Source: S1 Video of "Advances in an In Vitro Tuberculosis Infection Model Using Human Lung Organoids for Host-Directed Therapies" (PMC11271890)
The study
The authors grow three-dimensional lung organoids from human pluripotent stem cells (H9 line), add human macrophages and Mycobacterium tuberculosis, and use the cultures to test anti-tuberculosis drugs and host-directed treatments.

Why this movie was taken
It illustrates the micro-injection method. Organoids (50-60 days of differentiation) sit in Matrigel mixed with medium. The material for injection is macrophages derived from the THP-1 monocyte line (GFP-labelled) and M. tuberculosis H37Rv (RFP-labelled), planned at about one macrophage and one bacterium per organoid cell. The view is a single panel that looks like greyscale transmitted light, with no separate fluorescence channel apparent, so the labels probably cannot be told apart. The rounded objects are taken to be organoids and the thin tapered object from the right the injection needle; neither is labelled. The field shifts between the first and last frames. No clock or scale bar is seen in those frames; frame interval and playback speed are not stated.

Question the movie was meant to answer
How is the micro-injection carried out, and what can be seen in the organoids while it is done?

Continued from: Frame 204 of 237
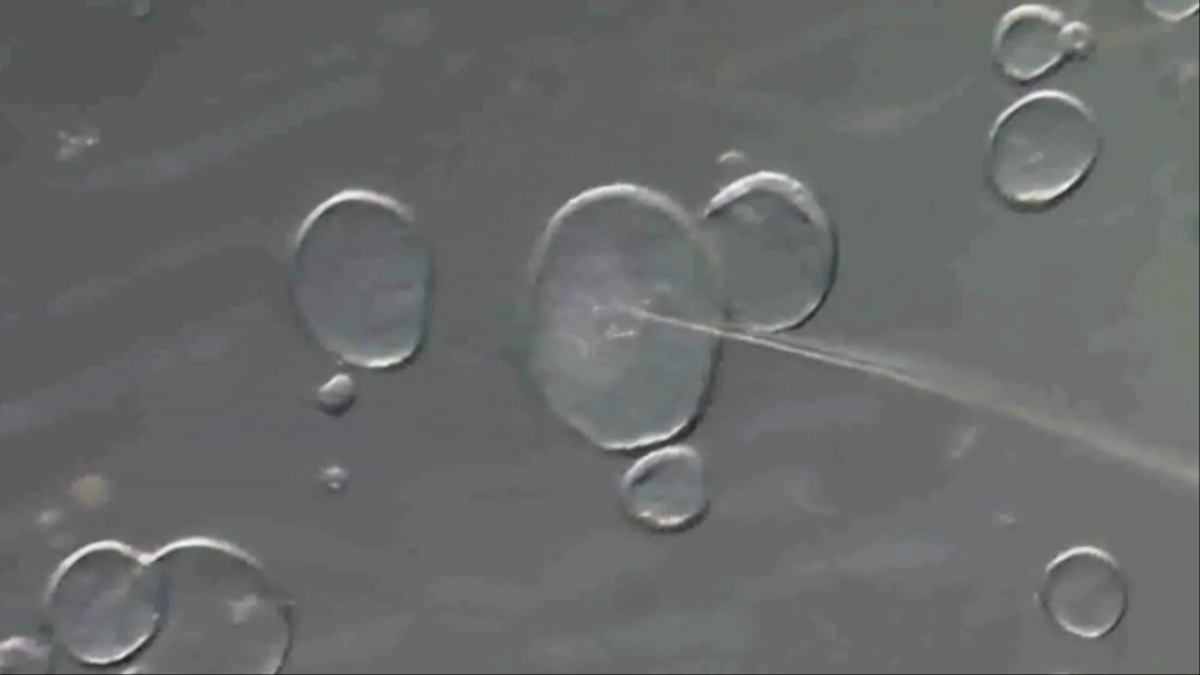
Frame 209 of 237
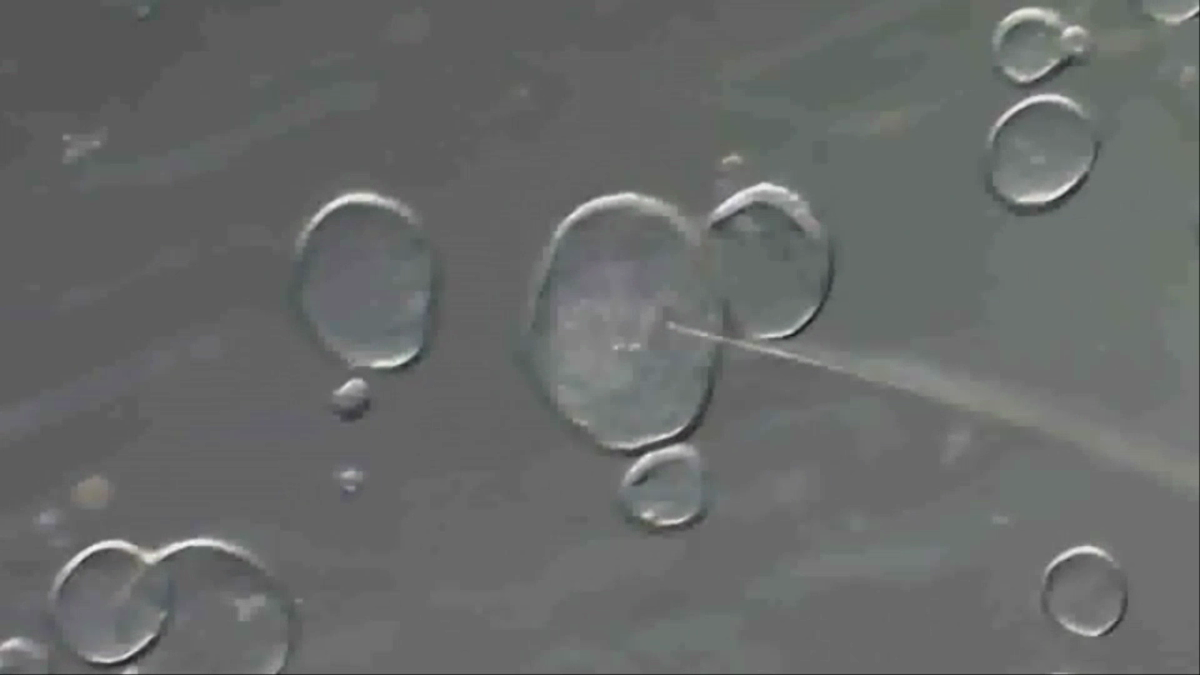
The injected organoid keeps losing volume at about the same pace: it shortens and narrows by about 3–4% each, its upper pole dropping while its lower pole holds still. Escape around the needle shaft, or back into the needle, remains the likeliest cause, driven by tension still left in the stretched epithelium and gel. The tip withdraws in small steps, then faster at the end, but is still inside, so a freely open puncture has not yet been tested.

The two small bodies beyond the far wall drift steadily toward the cyst, farther than that wall moves, so the matrix is probably relaxing with a delay, as a viscoelastic gel would. The abutting neighbour shifts with the sinking upper pole and becomes slightly shorter, as expected if contact or shared gel couples them.

The grains stay behind as the tip retreats, and the brightest group drifts toward the lower pole, probably carried by fluid displaced as the cyst shrinks. Image compression hides fine detail at the end, so their fainter look does not show loss.

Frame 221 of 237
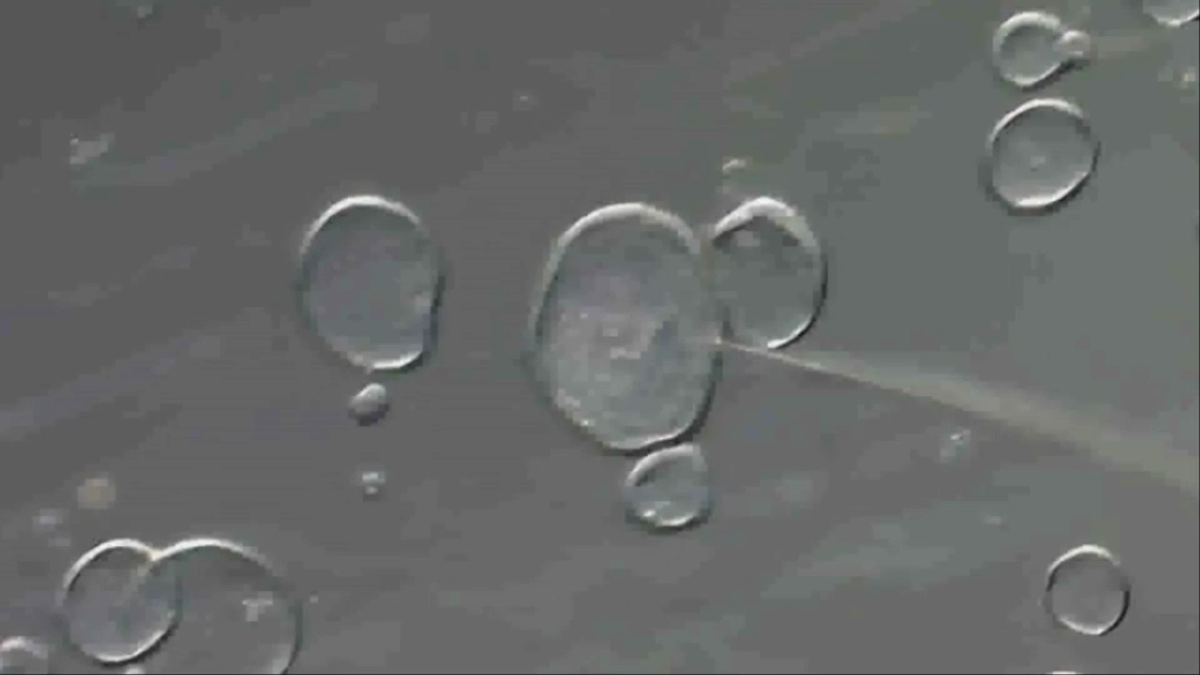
The injected organoid is close to releasing the needle and still deflating slowly. The tip withdraws steadily from the lumen to the entry wall, where it now overlaps the rim, so full exit is not certain. The cyst shortens by about 4%, its upper pole sinking while its width barely changes. Residual leakage around the shaft probably continues as wall tension falls; slow gel relaxation or a slight tilt could also contribute.

The entry wall does not tent outward with the retreating tip, so the epithelium seems not to grip the shaft strongly. The abutting neighbour sinks with the upper pole. The small bodies move further toward the cyst although its far wall holds still, and the far-side organoids follow less, so the gel is probably relaxing or being drawn along by the needle.

The central grains stay behind, and no plume appears in the gel. Their sharper texture at the end reflects clearing image compression, not new delivery. The organoid therefore appears to retain visible particles, but whether the puncture seals is still untested.

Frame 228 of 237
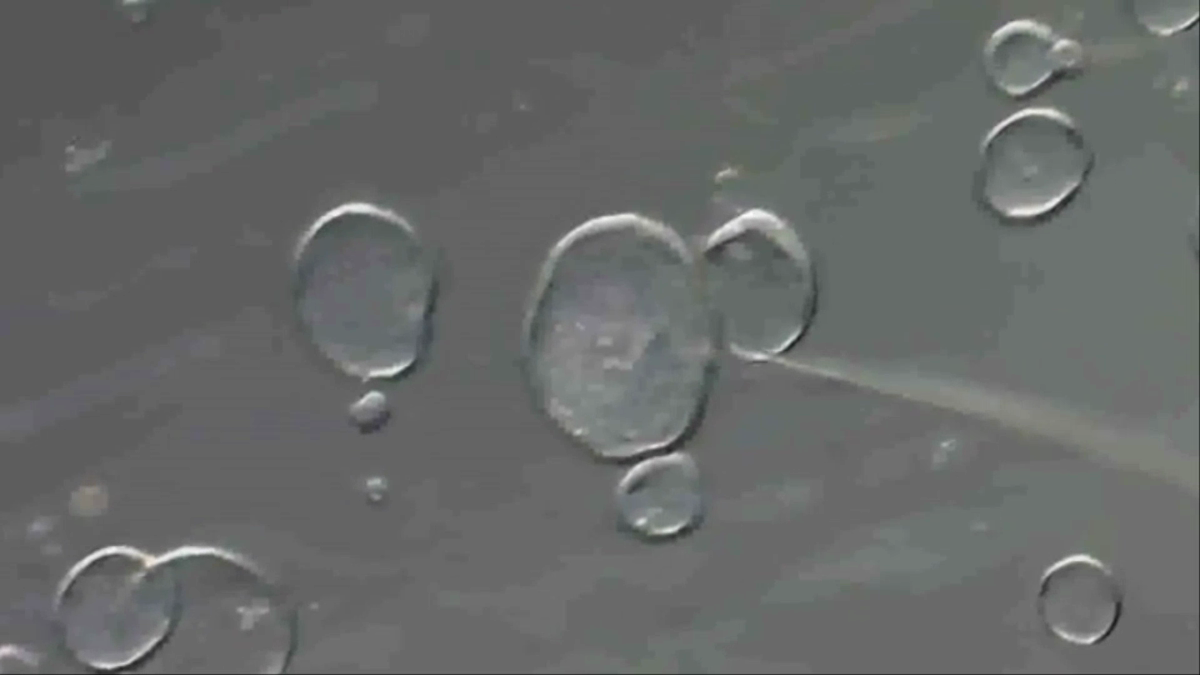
The punctured epithelium has now probably let go of the needle, and the organoid keeps its volume. The tip lingers at the entry wall for most of the interval, then appears clear of the rim and beside the lower edge of the abutting neighbour. The cyst's length and width change by only about 1–3%, within measurement error, so there is no sudden collapse at the moment the puncture first loses its plug.

The wall may be closing elastically around a narrow hole, helped by the gel pressing on it; with luminal pressure already reduced, little would drive fluid out. Cell-based repair would usually take longer and cannot be seen here.

Organoids across the field shift together at the end, so stage or gel movement is likelier than a response of the injected cyst. The farther small body also creeps toward that cyst, consistent with slow gel relaxation. The grains move with the organoid, and no plume appears outside, so visible particles are still retained.

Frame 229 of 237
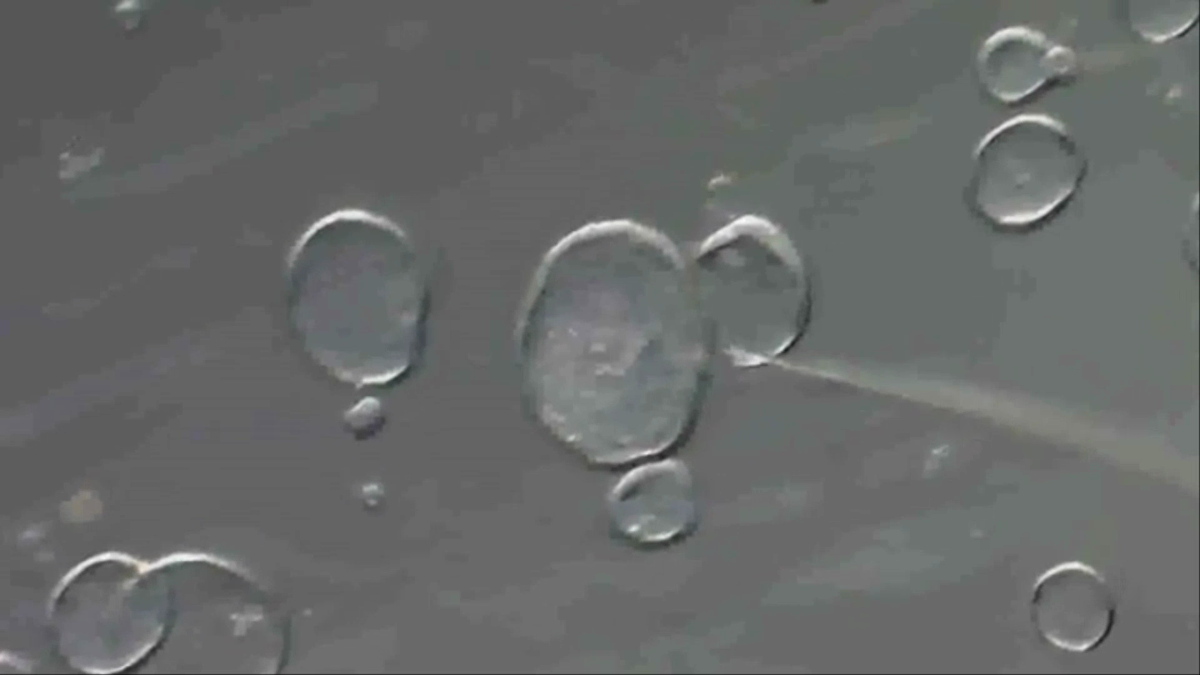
The injected organoid keeps its volume and shape as the whole culture slides past the needle. All the organoids, near and far, shift by the same small amount in the same direction, while the needle stays almost still. This is therefore movement of the dish or stage, not a response of the epithelium. Only the small bodies beyond the far wall lag a little, so they may be loosely held or still drifting back toward the cyst as the gel relaxes. The step also serves as a small mechanical test: the punctured cyst moves away from the tip without stretching, tenting or lagging behind the other organoids, which strengthens the view that its wall no longer holds the needle. The tip still overlaps the lower edge of the abutting neighbour, which moves along undeformed, so the needle is probably at another depth there or only lightly touching it.

The grains travel with the lumen in the same arrangement, and none appear outside the rim. The puncture shows no gross leak, but one frame is too short to judge a slow one.

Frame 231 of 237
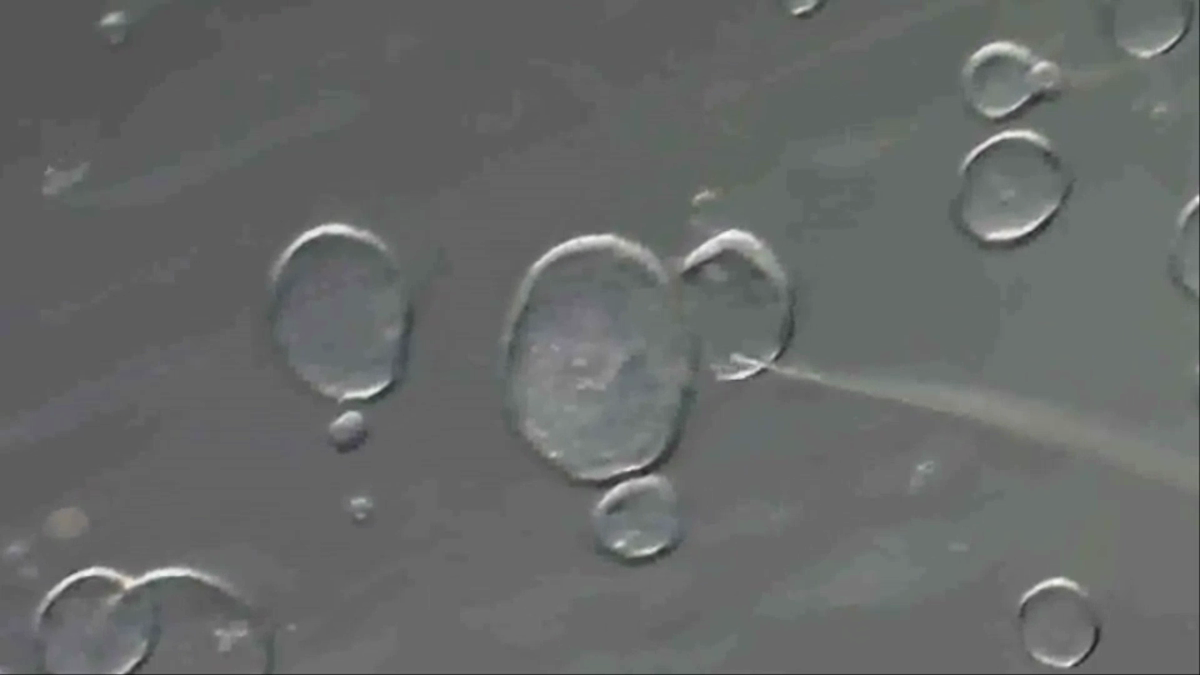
The injected organoid still holds its volume and its load while the culture slides further, and slightly faster, past a needle that drifts only a little the same way. Its length and width change by no more than about 1%, and its grains keep their arrangement. Organoids throughout the field shift together, so the dish or stage is still moving, probably to bring another organoid to the needle. The farther of the small bodies beyond the far wall lags, which suggests looser gel or continuing relaxation there.

The new information comes from the abutting neighbour. Its lower wall slides past the needle, so the tip now lies inside its outline, distinct from the rim. Yet this epithelium neither dents nor tears, and it keeps pace with the other organoids. A wall caught on the shaft should lag or indent, so the needle most likely passes above or below it. A clean puncture cannot be excluded, but no swelling or new grains suggest injection here.

No particles appear outside the injected cyst, so its puncture still shows no gross leak.

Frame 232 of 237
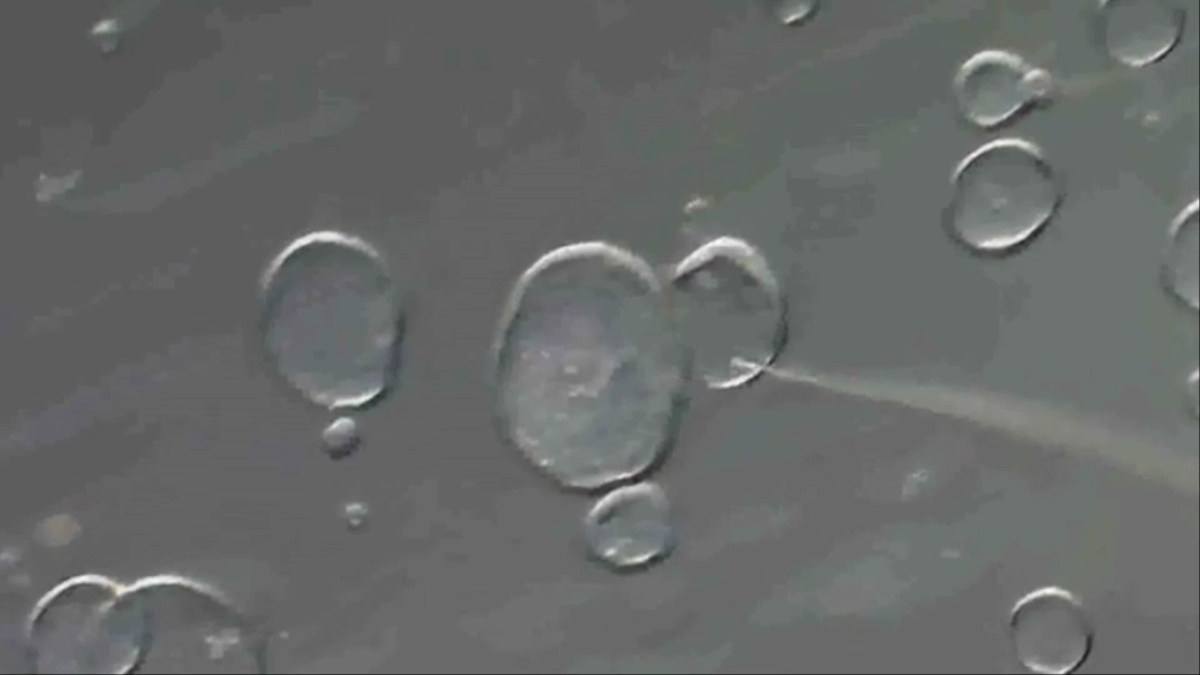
The injected organoid does not visibly change: it keeps its length, width and grain pattern while the culture moves another small step past the needle, which moves much less. Organoids across the field shift together by about the same amount, so the dish or stage is still carrying them, with no sign of an epithelial response. The farther small body again lags slightly.

The abutting neighbour again shows the most. Its lower wall slides further past the needle, so the tip now lies slightly deeper inside its outline, yet the wall stays smoothly curved and keeps its contact with the injected cyst. This adds a little support for the needle passing above or below this epithelium, though a clean puncture is still possible. The neighbour neither swells nor gains grains, so nothing suggests delivery into it.

No particles appear in the gel around the injected cyst. One frame excludes only a sudden, gross leak.

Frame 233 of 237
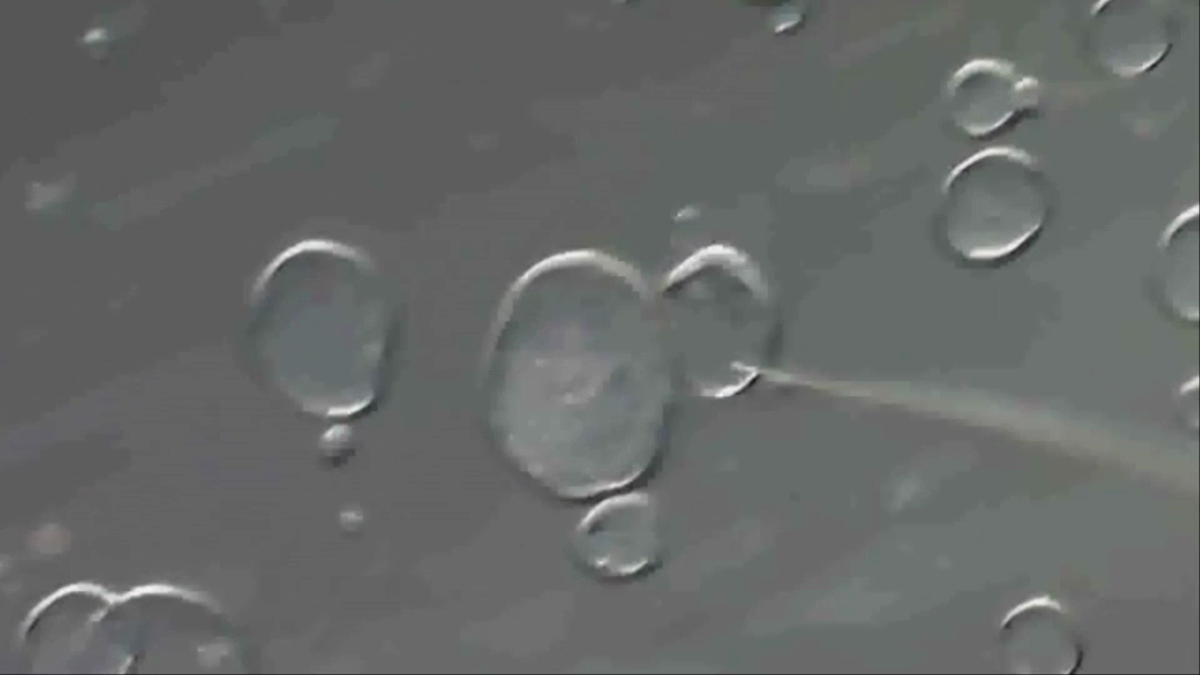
The injected organoid shows no visible response: its length and width hold steady while the culture takes another small step past the needle, which drifts only slightly the same way. Near and far organoids shift together by a similar amount, so the dish or stage is still carrying them. The small bodies beyond the far wall lag more clearly, moving only about half as far sideways, so the gel there is probably looser or still relaxing. The lumen's grains look fainter and smoother, but so does fine texture across the field, so image compression explains this better than dispersal or loss. No particles appear in the gel.

In the abutting neighbour, the tip remains just inside the outline but gets no deeper, because this step carries the wall partly along the needle rather than straight past it. The neighbour keeps its size and moves with the others, so the shaft is not visibly holding it back. Its rim meets the needle at a sharp corner, but blur there makes a small dent impossible to judge. The needle probably still passes above or below this epithelium, though this step adds little evidence.

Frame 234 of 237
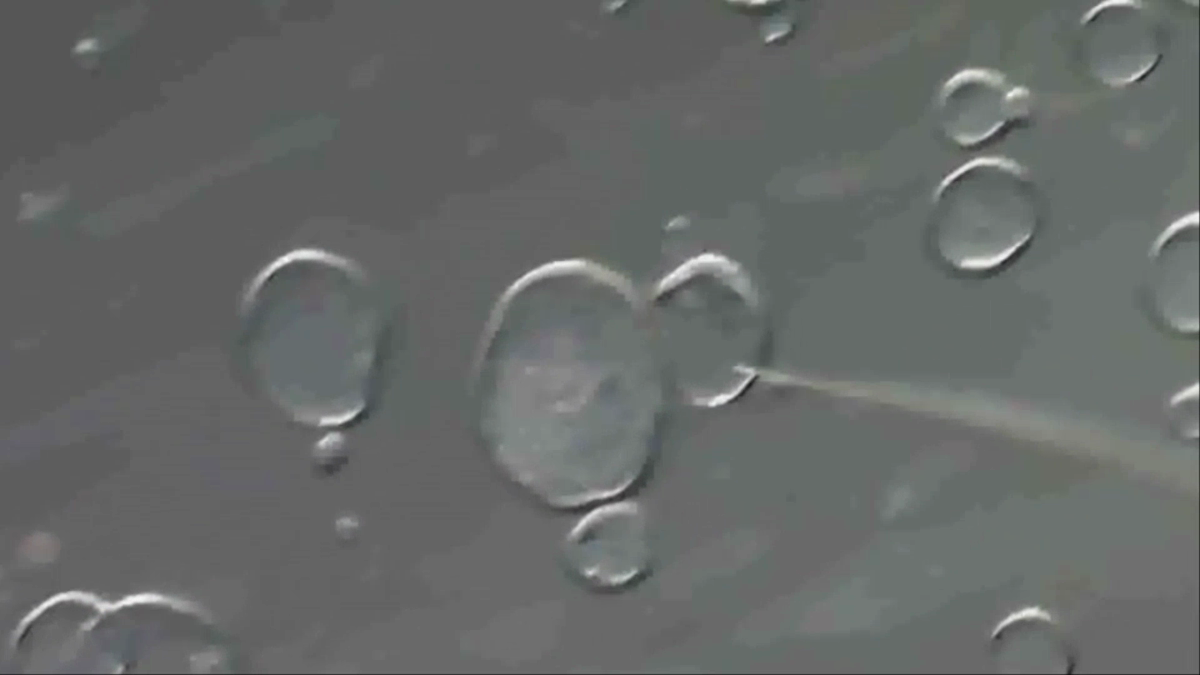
The injected organoid again shows no response of its own: its length, width and grain pattern hold while the culture takes another step past the nearly still needle. Organoids near and far shift together by about the same amount, so the dish or stage is still carrying them; the small bodies beyond the far wall again move less far sideways. The small cyst beneath the injected organoid keeps its spacing from it, and no particles appear in the gel, so there is still no sign of a gross leak.

The neighbouring epithelium keeps its size and moves with the rest, with the tip just inside its outline and no deeper. The sharp corner where rim meets shaft stays almost with the needle, mainly because this wall slides roughly along its own length there. A corner that stays put is therefore not evidence of a caught wall, though a small dent or puncture cannot be excluded. No swelling or new grains suggest delivery into this neighbour.

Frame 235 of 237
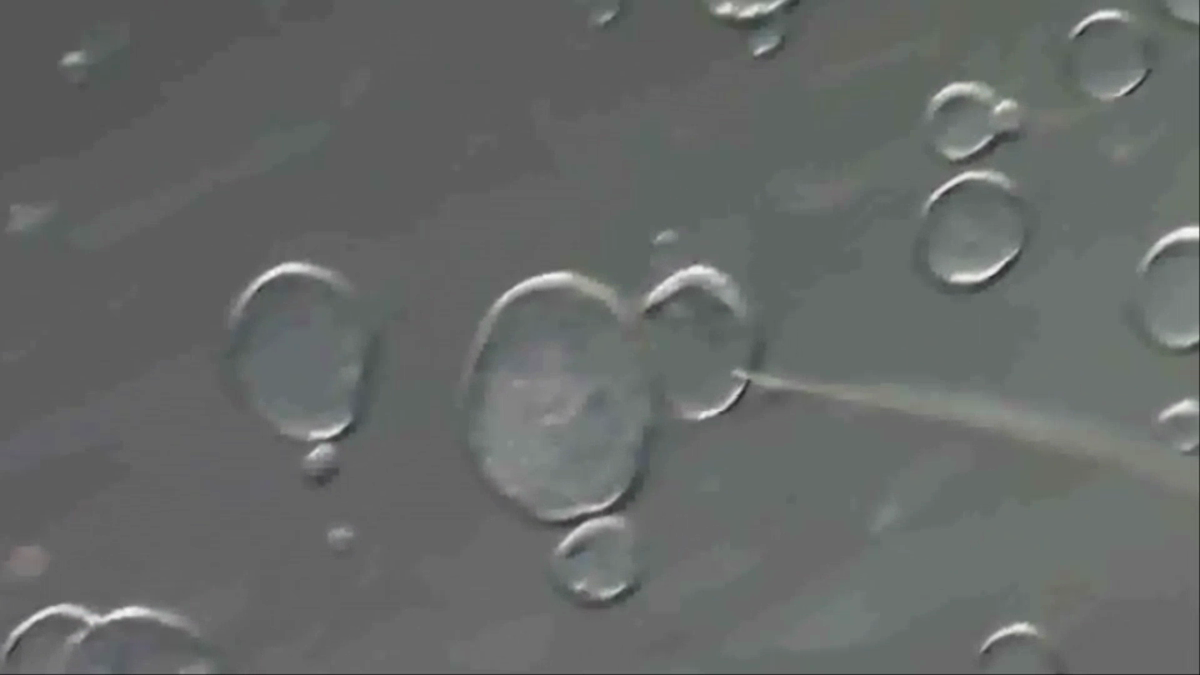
The injected organoid still shows no response of its own: it keeps its length, width and grain pattern as the culture takes another step past the needle. Near and far organoids shift together by about the same amount, so they are still being carried by the dish or stage, while the farther small body lags as before. No particles appear in the gel.

The abutting neighbour gives a small new clue. Its side wall now slides slightly back along the shaft, leaving the tip a little shallower inside its outline. The wall neither tents nor lags, and its lower rim looks rounder than before, so the earlier sharp corner was probably mostly blur rather than a dent. This modestly favours the needle lying above or below this epithelium, although a loose puncture would look similar. The tip moves slightly with the culture, which could be weak drag from the gel or handling of the needle. The neighbour's size is unchanged and it gains no grains.

